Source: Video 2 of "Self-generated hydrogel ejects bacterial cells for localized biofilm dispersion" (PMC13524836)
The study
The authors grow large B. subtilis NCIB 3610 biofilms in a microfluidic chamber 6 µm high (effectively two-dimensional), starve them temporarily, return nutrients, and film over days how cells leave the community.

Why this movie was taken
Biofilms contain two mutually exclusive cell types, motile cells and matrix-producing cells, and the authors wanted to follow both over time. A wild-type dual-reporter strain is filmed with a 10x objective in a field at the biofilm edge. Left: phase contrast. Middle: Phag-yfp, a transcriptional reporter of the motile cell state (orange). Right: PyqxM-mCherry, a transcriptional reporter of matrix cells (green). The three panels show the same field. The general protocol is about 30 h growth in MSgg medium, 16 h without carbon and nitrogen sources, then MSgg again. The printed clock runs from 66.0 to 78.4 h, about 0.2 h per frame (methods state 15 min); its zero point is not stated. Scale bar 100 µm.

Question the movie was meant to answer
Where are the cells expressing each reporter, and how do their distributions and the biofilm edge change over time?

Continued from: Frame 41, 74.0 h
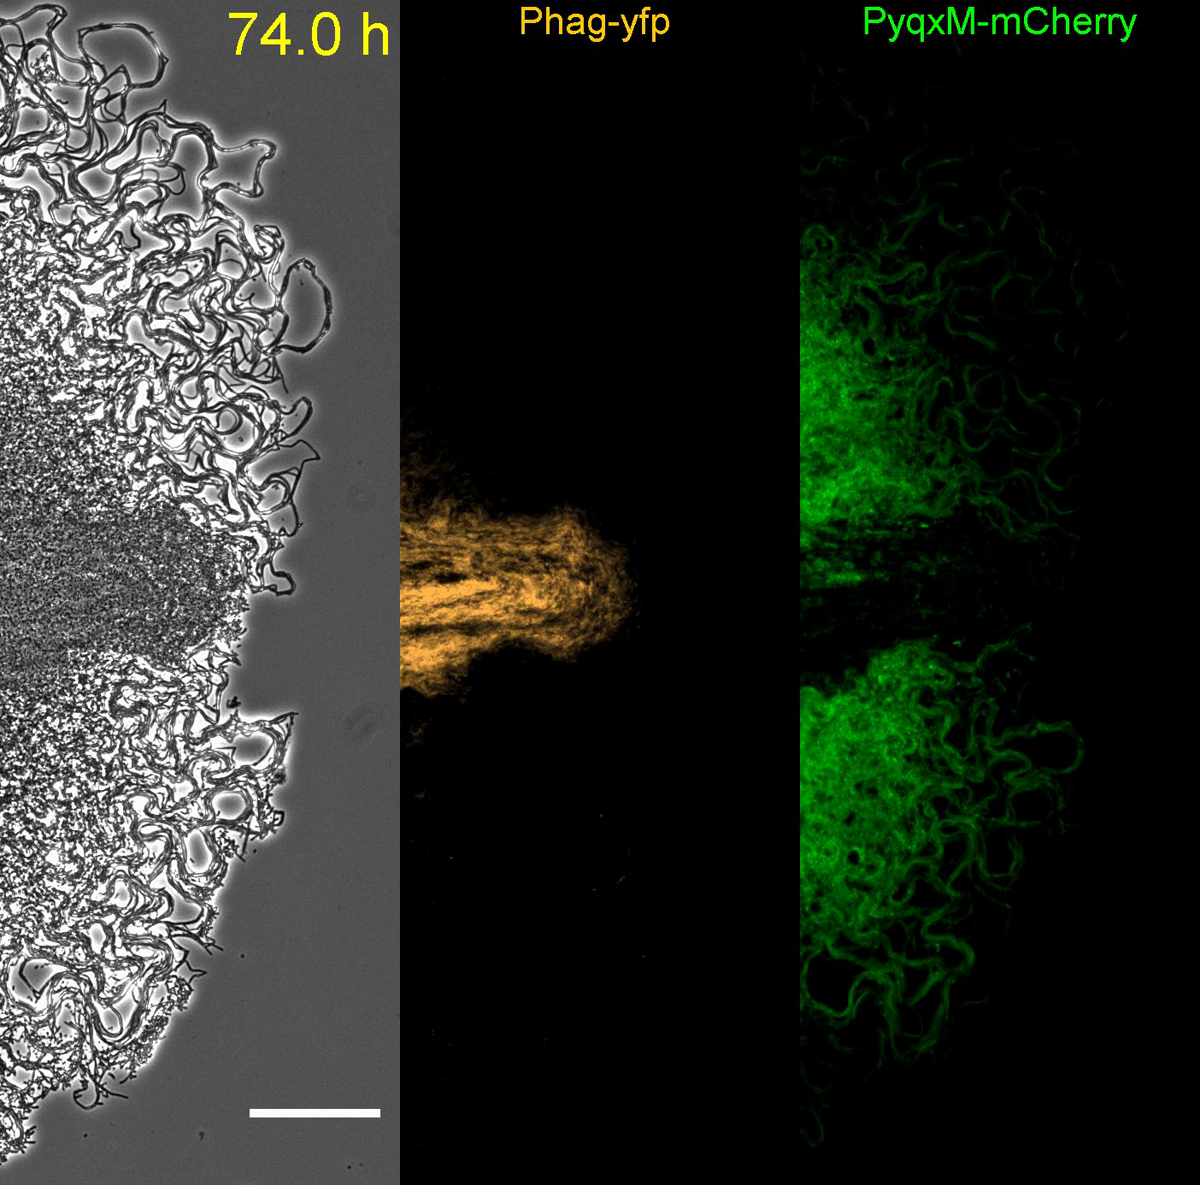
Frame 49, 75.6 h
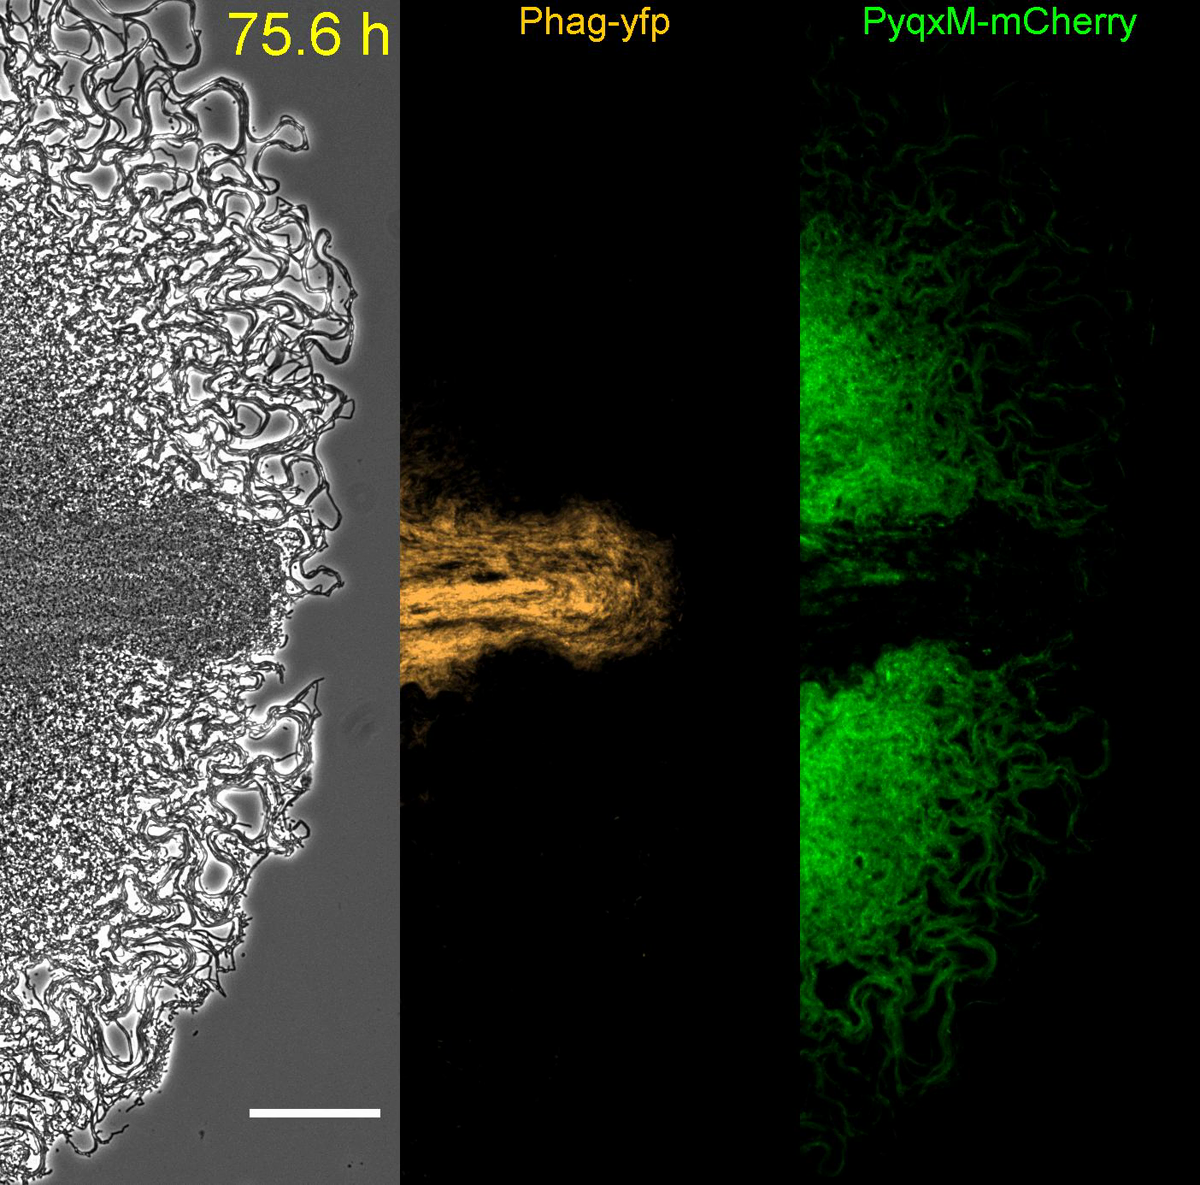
The motile domain outruns most of the matrix edge while remaining packed. Its front advances about 32 µm and Phag-yfp stays continuous with no thinning or holes. The supply from behind is weakening: cells enter the field at about 13 µm/h, down from about 16, yet move at about 21 µm/h nearer the tip, so roughly two-thirds of the lobe's area gain now comes from expansion in view, most simply by cell multiplication. Near the tip the Phag streaks curve and fan into a rounded head about 125 µm wide, whereas deeper in they run straight through a neck that stays near 105 µm. This suggests that pressure drives cells outward through the confining flanks, then lets them spread sideways where confinement eases. The chain loop at the upper shoulder moves out with the front, probably pushed by it.

Most matrix loops gain only about 15 to 30 µm. The large bulbous loop narrows as neighbouring chains fill in beneath it, so elongation still goes largely into folding and packing. The inner flanks have almost stopped, at about 2 to 4 µm/h, yet PyqxM-mCherry keeps rising in them. Matrix streaks within the motile domain persist.

A small dark clump in the notch below the motile front stays put as advancing chains close around it, and it is lost among them by about 75.2 h. It shows no evident Phag signal, so it is not evidence of motile dispersal.

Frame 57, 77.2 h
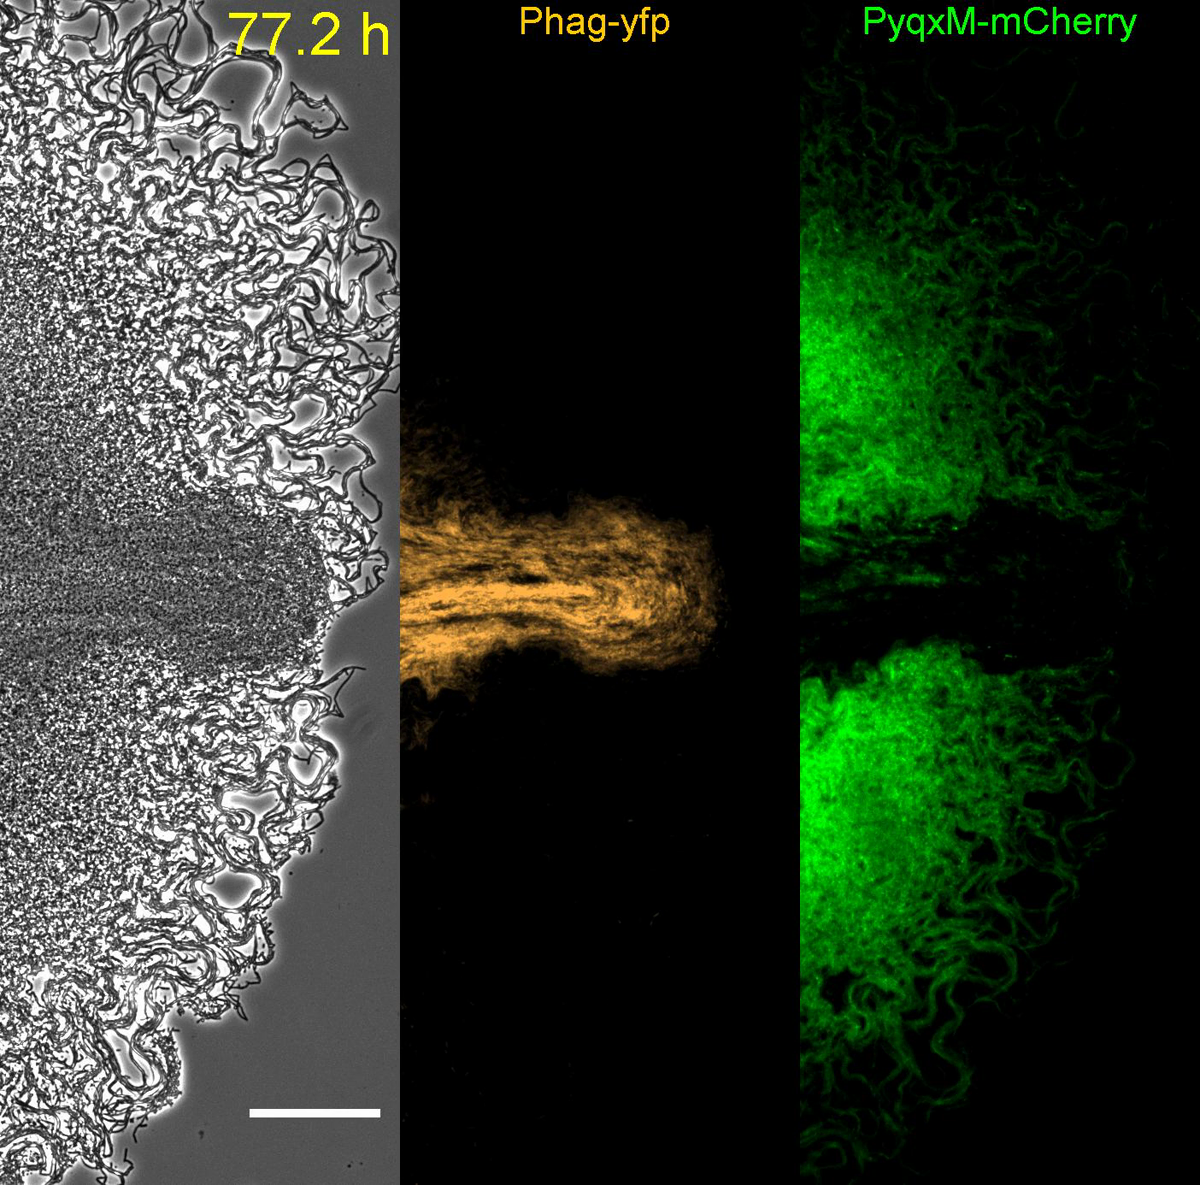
The motile domain still lengthens as a packed mass rather than emptying. Its front advances about 35 µm, with no thinning or holes, and the medium gains no visible crowd of departing cells. Most of the lengthening now happens in view: cells near the biofilm interior move at only about 9 µm/h, but those in the head move at about 22 µm/h, so the neck region stretches and inflow supplies only about a fifth of the area gain. Multiplication of the motile cells is the simplest source of the rest. The motion does not slow at the front; the Phag-yfp streaks bend into nested arcs there because cells also spread sideways into the head. The shoulder chains ride ahead of it.

The upper matrix chains move out at least 25 to 30 µm before the foremost leave the field near 76.6 h, while many lower loops gain only about 10 to 25 µm. The inner flanks are nearly stationary, at about 1 µm/h.

Toward the biofilm interior, Phag-yfp becomes clearer on both sides of the motile core, continuing a slow rise in granular, PyqxM-mCherry-rich zones. These Phag-expressing cells stay with the surrounding matrix and barely move, so they are unlikely to be flowing in. Embedded motile cells may be multiplying or raising *hag* expression, or some matrix cells may be switching state; at this magnification, overlap need not mean co-expression within one cell. PyqxM-mCherry also brightens, so the matrix population is not being replaced.

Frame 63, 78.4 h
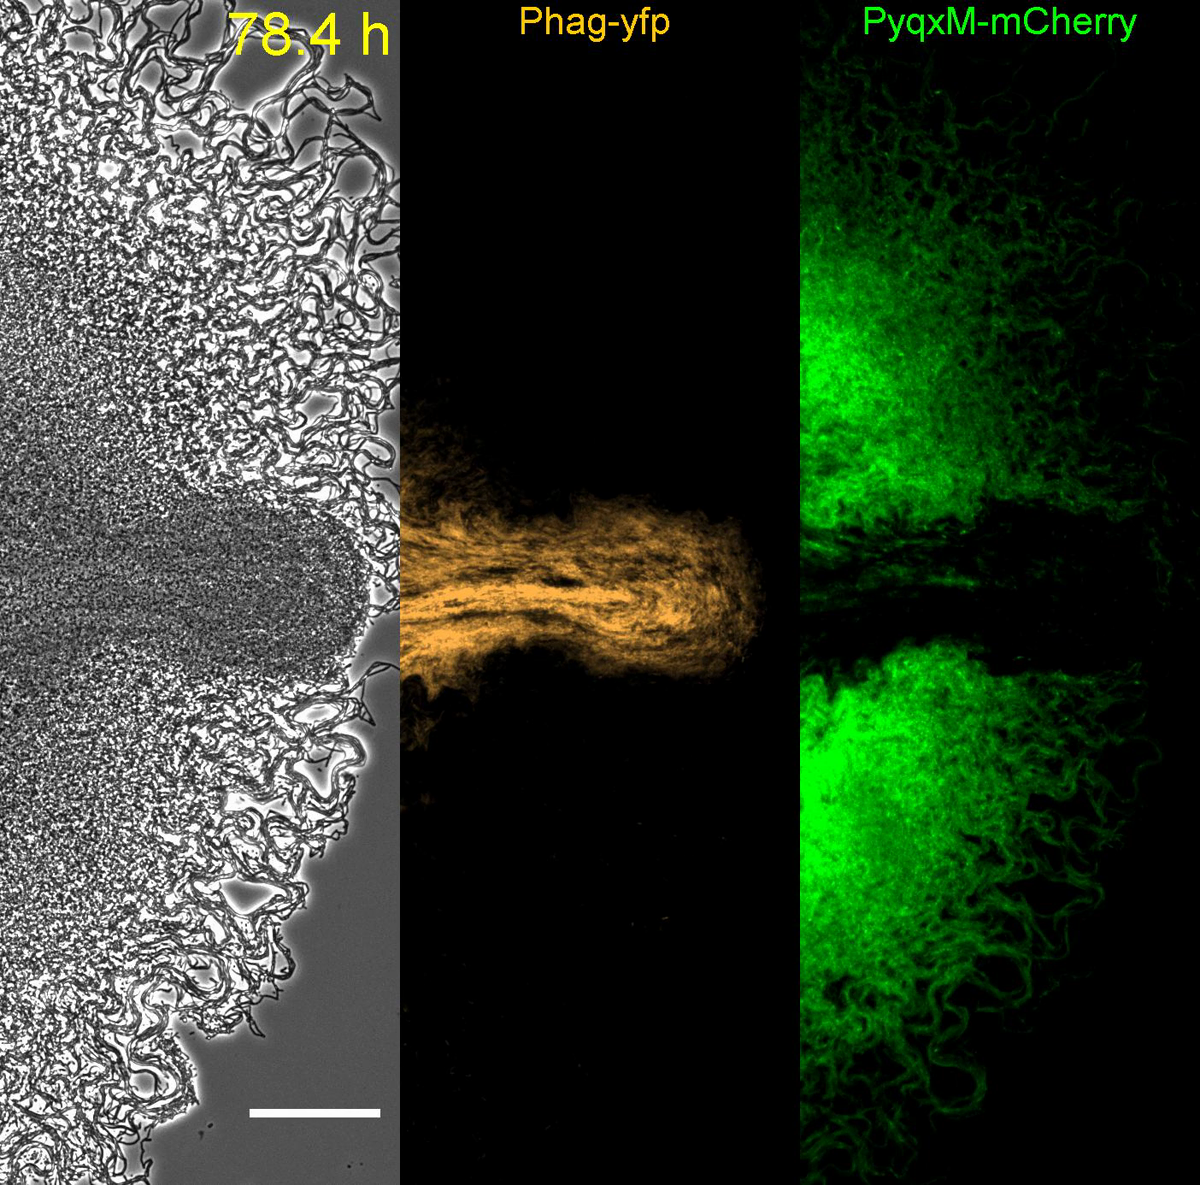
The motile domain ends the movie still expanding as a packed mass, with no sign of dispersal. Its front advances about 30 µm in this shorter interval, about 25 µm/h, its fastest pace so far. Cells enter from the interior at only about 6 to 7 µm/h, so most of the advance comes from the stretching neck region behind the head. Phag-yfp remains continuous, and the medium gains no visible crowd of cells. In the companion wild-type movie, departing cells form an obvious loose plume that keeps spreading over 4 h, so a release of that size would be noticed here, though single swimmers could still escape unseen between frames. The shoulder chains move outward with the motile front, as expected if it pushes them, but their outer parts have left the field, so thinning of that fringe cannot be judged.

Lower matrix loops advance about 12 to 28 µm, while the inner flanks are at a standstill, at 1 µm/h or less. PyqxM-mCherry nevertheless brightens there, especially in the lower flank. Because these cells are packed and stationary, they are probably making reporter faster than slow growth dilutes it, or packing more deeply, rather than being joined by incoming cells.

Over the whole record, expansion carries both states outward in largely separate domains: a motile lobe, fed first from the interior and later by its own expansion, slides out between PyqxM-reporting flanks that stall inside and grow at their rims. Any later departure lies beyond this evidence.

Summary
The biofilm edge expands through two cell states that move differently. From earlier work, motile cells express *hag* and separate after division, while matrix cells express *yqxM* and remain chained. At 66.0 h, Phag-yfp marks the inner part of a compact mid-edge cluster of short cells, and PyqxM-mCherry marks mainly the lower looping chains; the upper chains barely report it. By 69.2 h, growing chains bow outward, probably by buckling, and carry neighbours with them. By 72.4 h, their inner regions pack into a granular, PyqxM-rich zone and slow to about 5 µm/h, while the motile domain slides past them at about 16 to 22 µm/h as a streaked lobe. By 75.6 h the lobe has a rounded head. By 78.4 h the inner flanks are nearly stationary and the motile front moves at about 25 µm/h. That front advances about 225 µm in total, speeding up from roughly 10 to 13 µm/h. At first the lobe is largely fed by brighter motile cells pushed in from deeper in the biofilm (about 60% of its area gain near 70 h). Inflow then falls to about 15%, while expansion in view continues at up to about 10% per hour, consistent with a doubling time of 7 h or longer. Growth pressure in a confined layer explains this best; no mass departure appears.

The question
Phag-yfp cells occupy one central lobe, and PyqxM-mCherry cells occupy the flanks. This separation is clear from 69.2 h and sharpest at 75.6 and 78.4 h, although PyqxM streaks enter the lobe and the reporters overlap regionally near the inner upper flank. The edge advances throughout, with folding chains on both sides and a motile front that accelerates. The movie answers the distribution and edge question clearly for this field. It answers the wider question of how cells leave only partly: the lobe shows no emptying by 78.4 h. In the companion wild-type movie, whose clock also starts at 66.0 h, a loose plume of cells leaves the edge within half an hour and keeps spreading; nothing like it occurs here. The authors' model movie, in which a motile core pushes a finger through a matrix ring to the edge, resembles what is seen, so this may be a stage before release. Fast single swimmers could be missed, later times are absent, and the nutrient phase is not stated.

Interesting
The motile lobe lengthens between four- and fivefold within the field, while its neck stays near 105 µm wide once formed. Matrix flanks may act as walls that channel motile cells, and the shear between moving lobe and stalled flanks supports this. Patches of motile cells keep their neighbours for hours as they travel, which argues against free swimming inside the lobe but does not exclude a contribution. I am moderately sure of channelling. Tracking cells in matrix-deficient flanks, and in a paralysed-flagellum strain, would separate these causes.

PyqxM-mCherry is brightest in the packed interior and weak in the outermost chains, and it keeps rising in cells that have stopped moving, so inflow of bright cells does not explain it. Slow growth first raises matrix gene expression in other work (PMC10134886) and also dilutes stable mCherry less; deeper cell packing could add. The gradient is clear, its cause uncertain. A constitutive reference reporter and an unstable PyqxM reporter would test this, and higher magnification would show whether chains break up there. Within the motile lobe the opposite happens: faint PyqxM signal fades as cells move outward, as if inherited mCherry were being diluted in motile descendants. This is a guess that lineage tracking could test.

Many short cells have little signal from either reporter, both in the lower rim (69.2 and 72.4 h) and in the outermost layer of the motile lobe, which stays dim as it is carried at the tip. Cells expressing neither *hag* nor *tapA* are common in growing wild-type cultures (PMC6123443), so these could be an undecided state, or they could be sporulating or express below the display threshold. I am not very sure; single-cell imaging with a sporulation reporter and lineage tracking would help.

